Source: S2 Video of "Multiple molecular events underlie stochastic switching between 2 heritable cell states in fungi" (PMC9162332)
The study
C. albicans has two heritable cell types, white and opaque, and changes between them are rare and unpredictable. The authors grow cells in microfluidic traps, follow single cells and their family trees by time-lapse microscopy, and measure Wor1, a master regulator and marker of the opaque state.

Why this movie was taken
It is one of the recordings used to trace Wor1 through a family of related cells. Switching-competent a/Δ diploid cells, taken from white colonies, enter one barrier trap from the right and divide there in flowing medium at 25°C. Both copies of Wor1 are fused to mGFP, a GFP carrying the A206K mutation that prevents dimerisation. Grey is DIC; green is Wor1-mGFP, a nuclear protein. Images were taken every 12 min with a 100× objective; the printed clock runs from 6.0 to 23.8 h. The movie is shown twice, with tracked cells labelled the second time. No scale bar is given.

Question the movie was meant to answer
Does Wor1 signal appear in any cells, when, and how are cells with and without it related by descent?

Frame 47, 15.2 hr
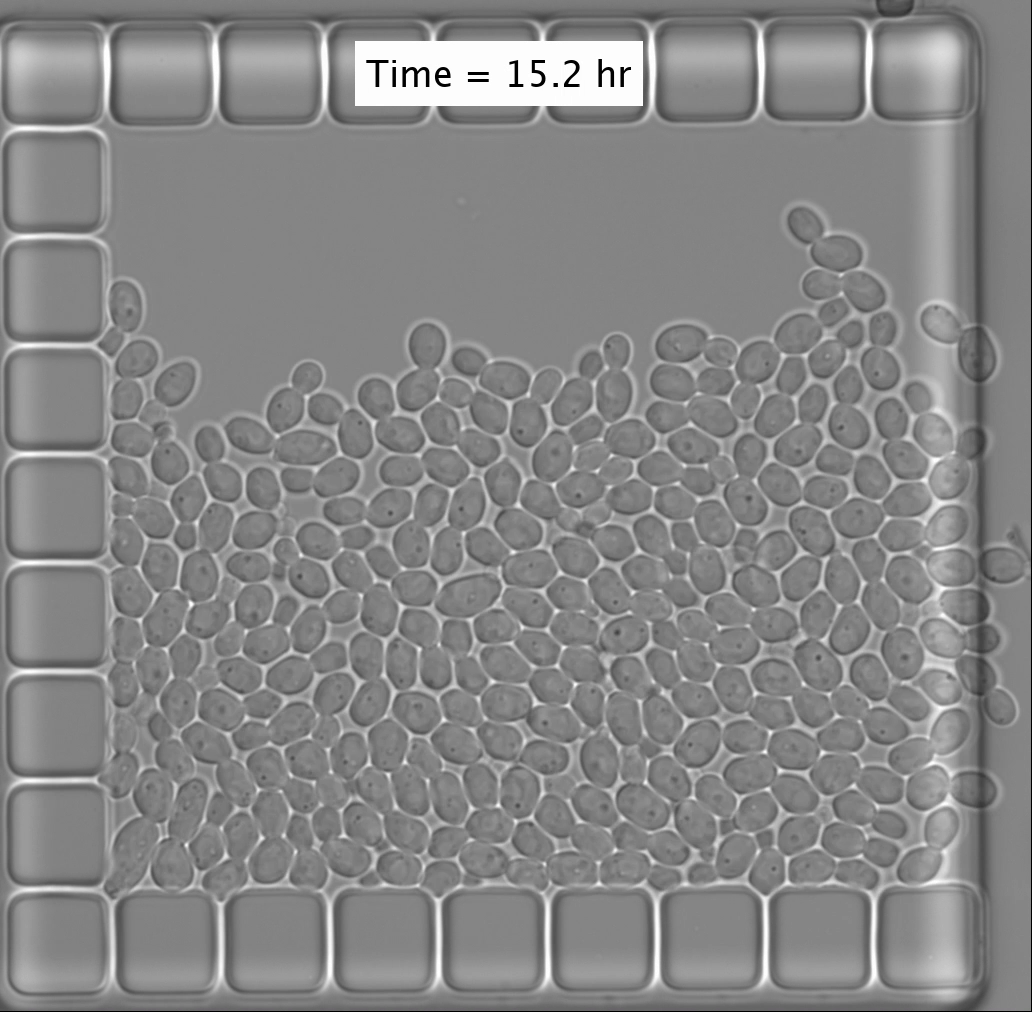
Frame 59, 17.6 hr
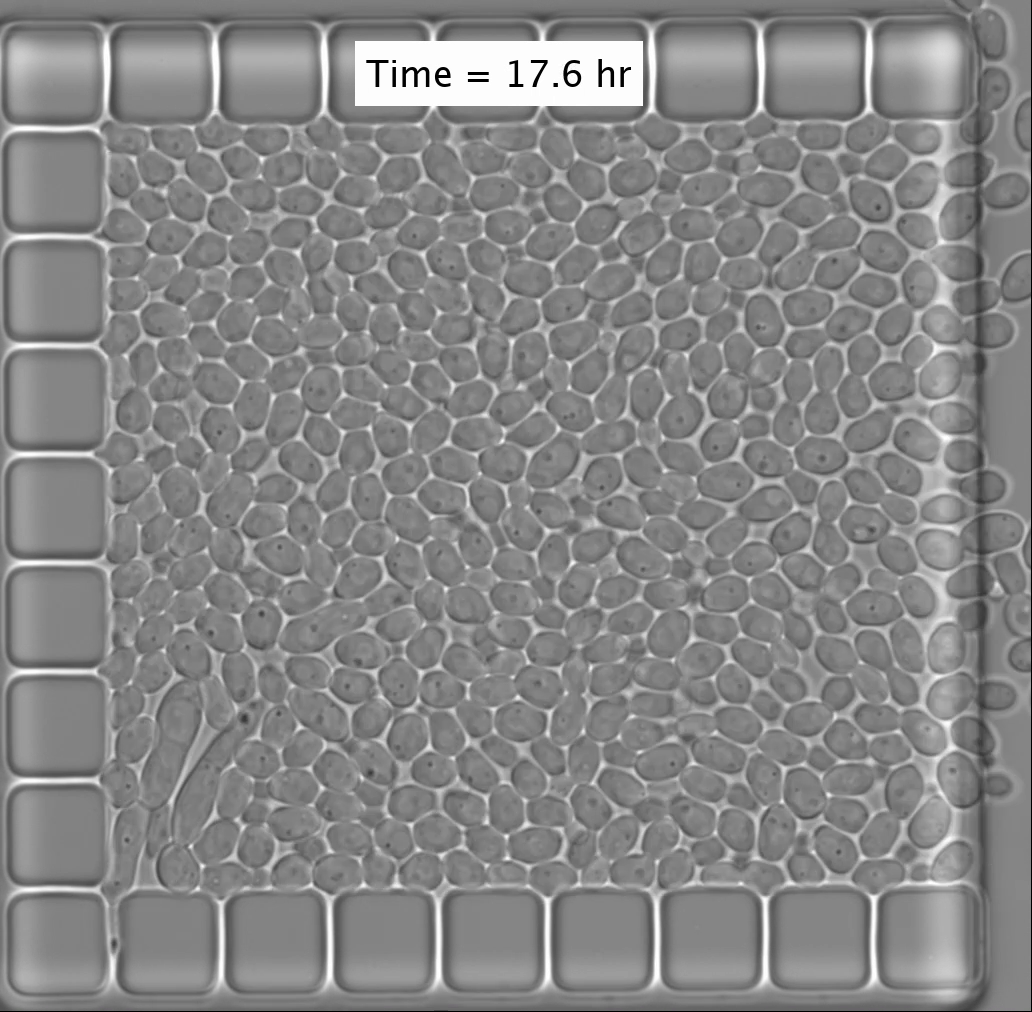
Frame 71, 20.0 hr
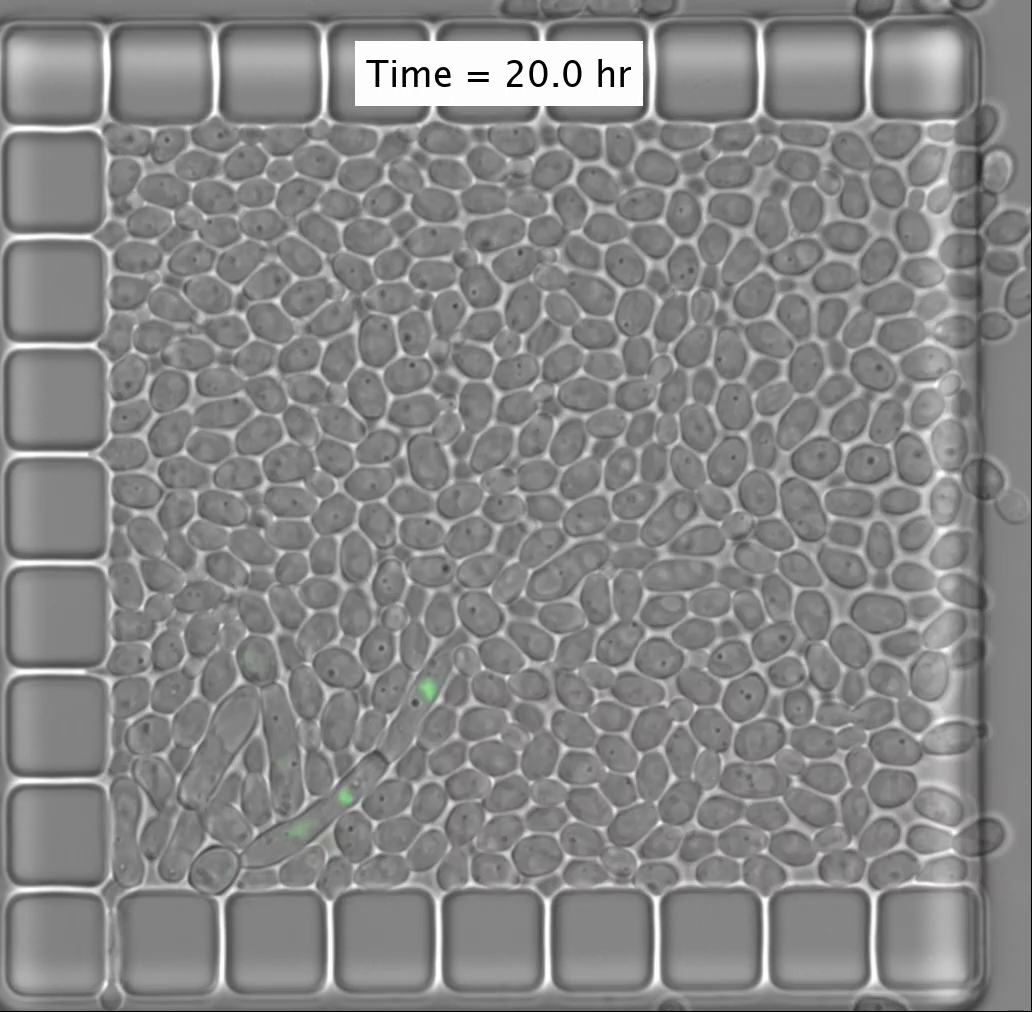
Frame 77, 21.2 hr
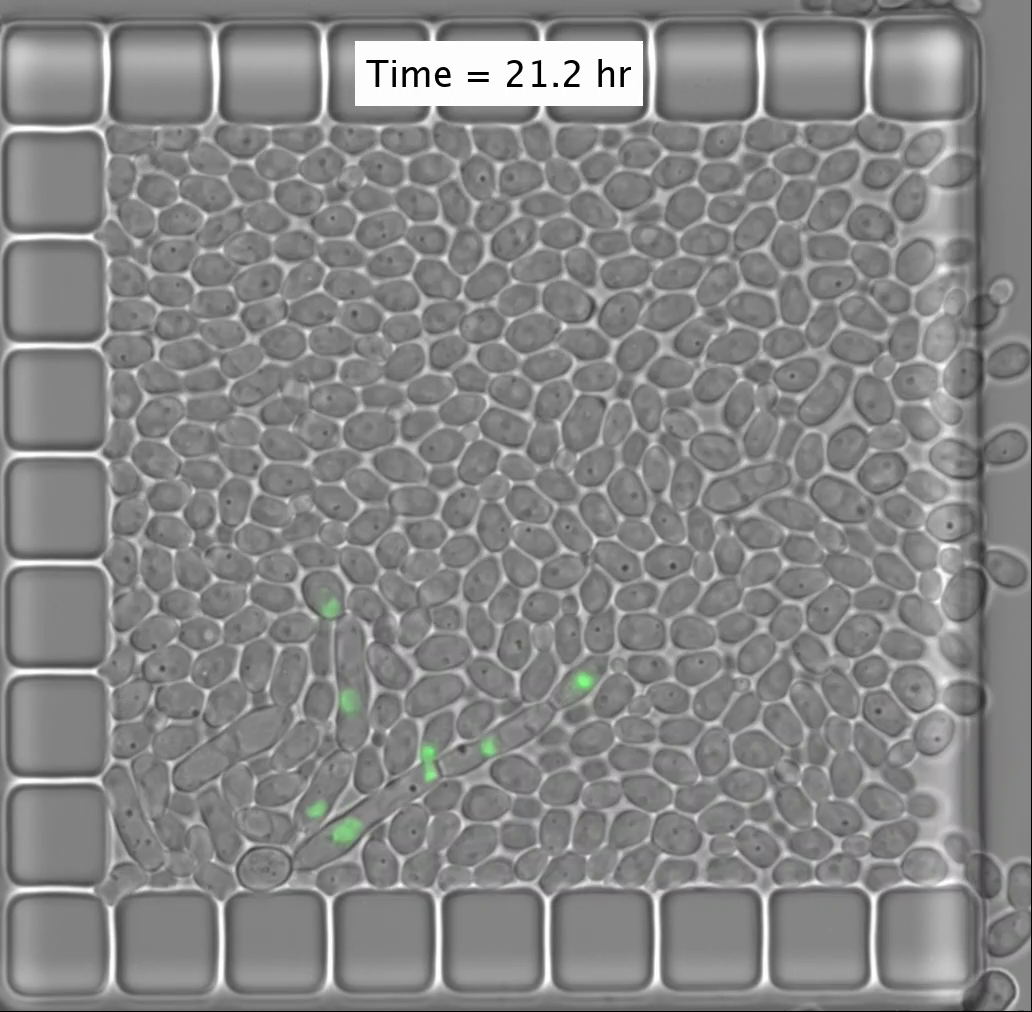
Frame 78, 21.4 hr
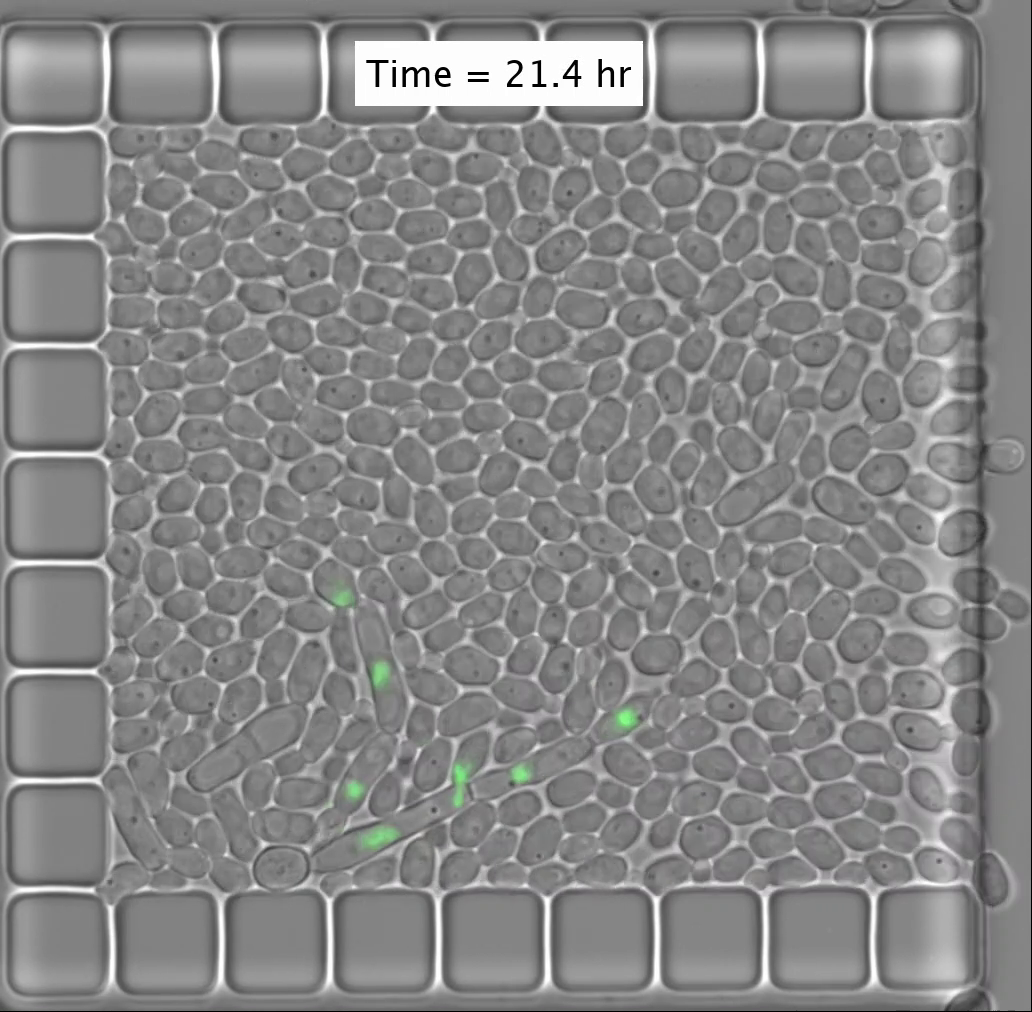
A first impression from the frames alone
The dark linking cell 2.1 may have lost its nucleus to its bud, so it may not be a true off cell. Seen: 2.1 buds once, at about 14.0 h, and never again. It becomes a large round cell with no Wor1 nucleus, only faint specks. Its bud 2.1.1 already shows two separate Wor1 spots at 18.0 h, before its own visible divisions. Later in the same family, nuclei enter buds whole (2.4, 2.1.1.2) and divide there. Inference: the nucleus of 2.1 probably moved into 2.1.1 and divided there, leaving both products in the bud and 2.1 without a nucleus. This one step would explain the binucleate bud, the end of budding in 2.1 and its darkness between a positive mother and a positive daughter. The pedigree would then have one less exception, with 2.2 as the main discordant branch.

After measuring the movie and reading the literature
Mother yeast cell lost nucleus to its bud
The one dark cell linking glowing relatives in this family probably stayed dark because its nucleus moved into its only bud, which is what the authors themselves mark with an asterisk in their family-tree figure.

In this family of switching Candida cells, one cell, 2.1, stays dark between a mother (2) and a daughter (2.1.1) that both turn on Wor1. The first reader proposed that 2.1 no longer has a nucleus. The decisive test, a nuclear marker, does not exist here: any transfer precedes visible Wor1, and DIC cannot locate nuclei even in positive cells.

Most of what was seen holds. 2.1 makes one bud at about 14 h and no other, while 2.2 beside it makes seven. It swells by about 22%. Its only late signal is faint scattered specks. Whole nuclei do enter buds later in this family, in 2 of 2 cases named, 2.4 and 2.1.1.2, and divide there. One of these cuts both ways: cell 2 looks speckled while its nucleus is in 2.4, but a nucleus returns to it by 23.8 h. In the other, 2.1.1 kept a second nucleus. So entry is seen twice, a mother left empty not once.

One part does not hold as stated. The two Wor1 spots at 18.0 h do appear together, but the distal one lies beyond a waist, in the outgrowth that the authors name 2.1.1.1 one frame later. This looks like 2.1.1 dividing into its own bud. A binucleate 2.1.1 is clear only from about 19.2 to 20.4 h. The 18.0 h pair is weak evidence for the fate of 2.1's nucleus.

The source paper settles novelty. Fig 3C is the pedigree of this movie, 2.1 carries an asterisk, and the legend says that the asterisked cell 'lost its nucleus to its daughter cell'. The Results describe mothers that no longer divide after both nuclei stay in the elongated daughter. Fig C shows examples, and Fig F marks three more cells. S1 Video has a look-alike, cell 1.1 (1 of 1 movies). The pedigree consequence is also already drawn: only the second daughter, 2.2, is counted as not activating. Similar nuclear behaviour in filaments was reported earlier.

Verdict: that 2.1 lost its nucleus is probably right (about 85%, largely on the authors' word) and is already published. That this step made the two spots at 18.0 h is probably wrong. An arrested cell with a silent nucleus is not excluded. Nothing here needs follow-up as a new finding.

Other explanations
1. 2.1 keeps a Wor1-negative nucleus and is arrested or dying (about 12%). For: dark, not budding, late granular specks that could be autofluorescence. Against: close relatives in the same corner bud on; authors mark nucleus loss. Not excluded without a marker.
2. 2.1 buds again, hidden by crowding (about 3%). Against: outline clear through frame 90; authors count one daughter.
3. For the 18.0 h spots: ordinary mitosis of one 2.1.1 nucleus into 2.1.1.1 (about 75%) against a binucleate state inherited from 2.1 (about 25%, all variants). For mitosis: the waist, the label 0.2 h later, and a birth-to-first-bud delay of about 4 h like 2.2. For the binucleate state: the paper says that such losses make polyploid daughters, nuclei of this family do divide inside buds, and the 2.1.1 nucleus is among the largest late on.

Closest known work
PMC9162332 (source, opened): same cell, same movie, same conclusion. Nothing is left as new, except that I find the 18.0 h spots to be poor evidence for it.
PMC4767323 (opened): C. albicans filaments, nuclei divide within one compartment and not across the septum (0 of 42 across), and some cells keep several nucleoli. Same kind of mitosis; one sister normally crosses to the daughter, and white-opaque switching is not studied.
PMC3958355 (opened): fluconazole-treated C. albicans forms binucleate trimeras and tetraploids. Different cause; no loss of the mother's nucleus in the passages read.
PMC12584667 (not opened, abstract): in basidiomycete yeasts the nucleus normally enters the daughter, divides there and is segregated to both cells.

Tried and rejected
Looked for a nucleus in the DIC of 2.1 at 15.4-18.8 h: only granules and vacuole-like areas, and the texture test cannot find nuclei even in positive cells. A first speck measurement read zero because of a display-scale error in my positions and was redone. Nuclear area as a ploidy proxy was rejected: 2.1.1 reaches 1566 px at frame 90 but another nucleus reaches 1354 px, and the display clips.

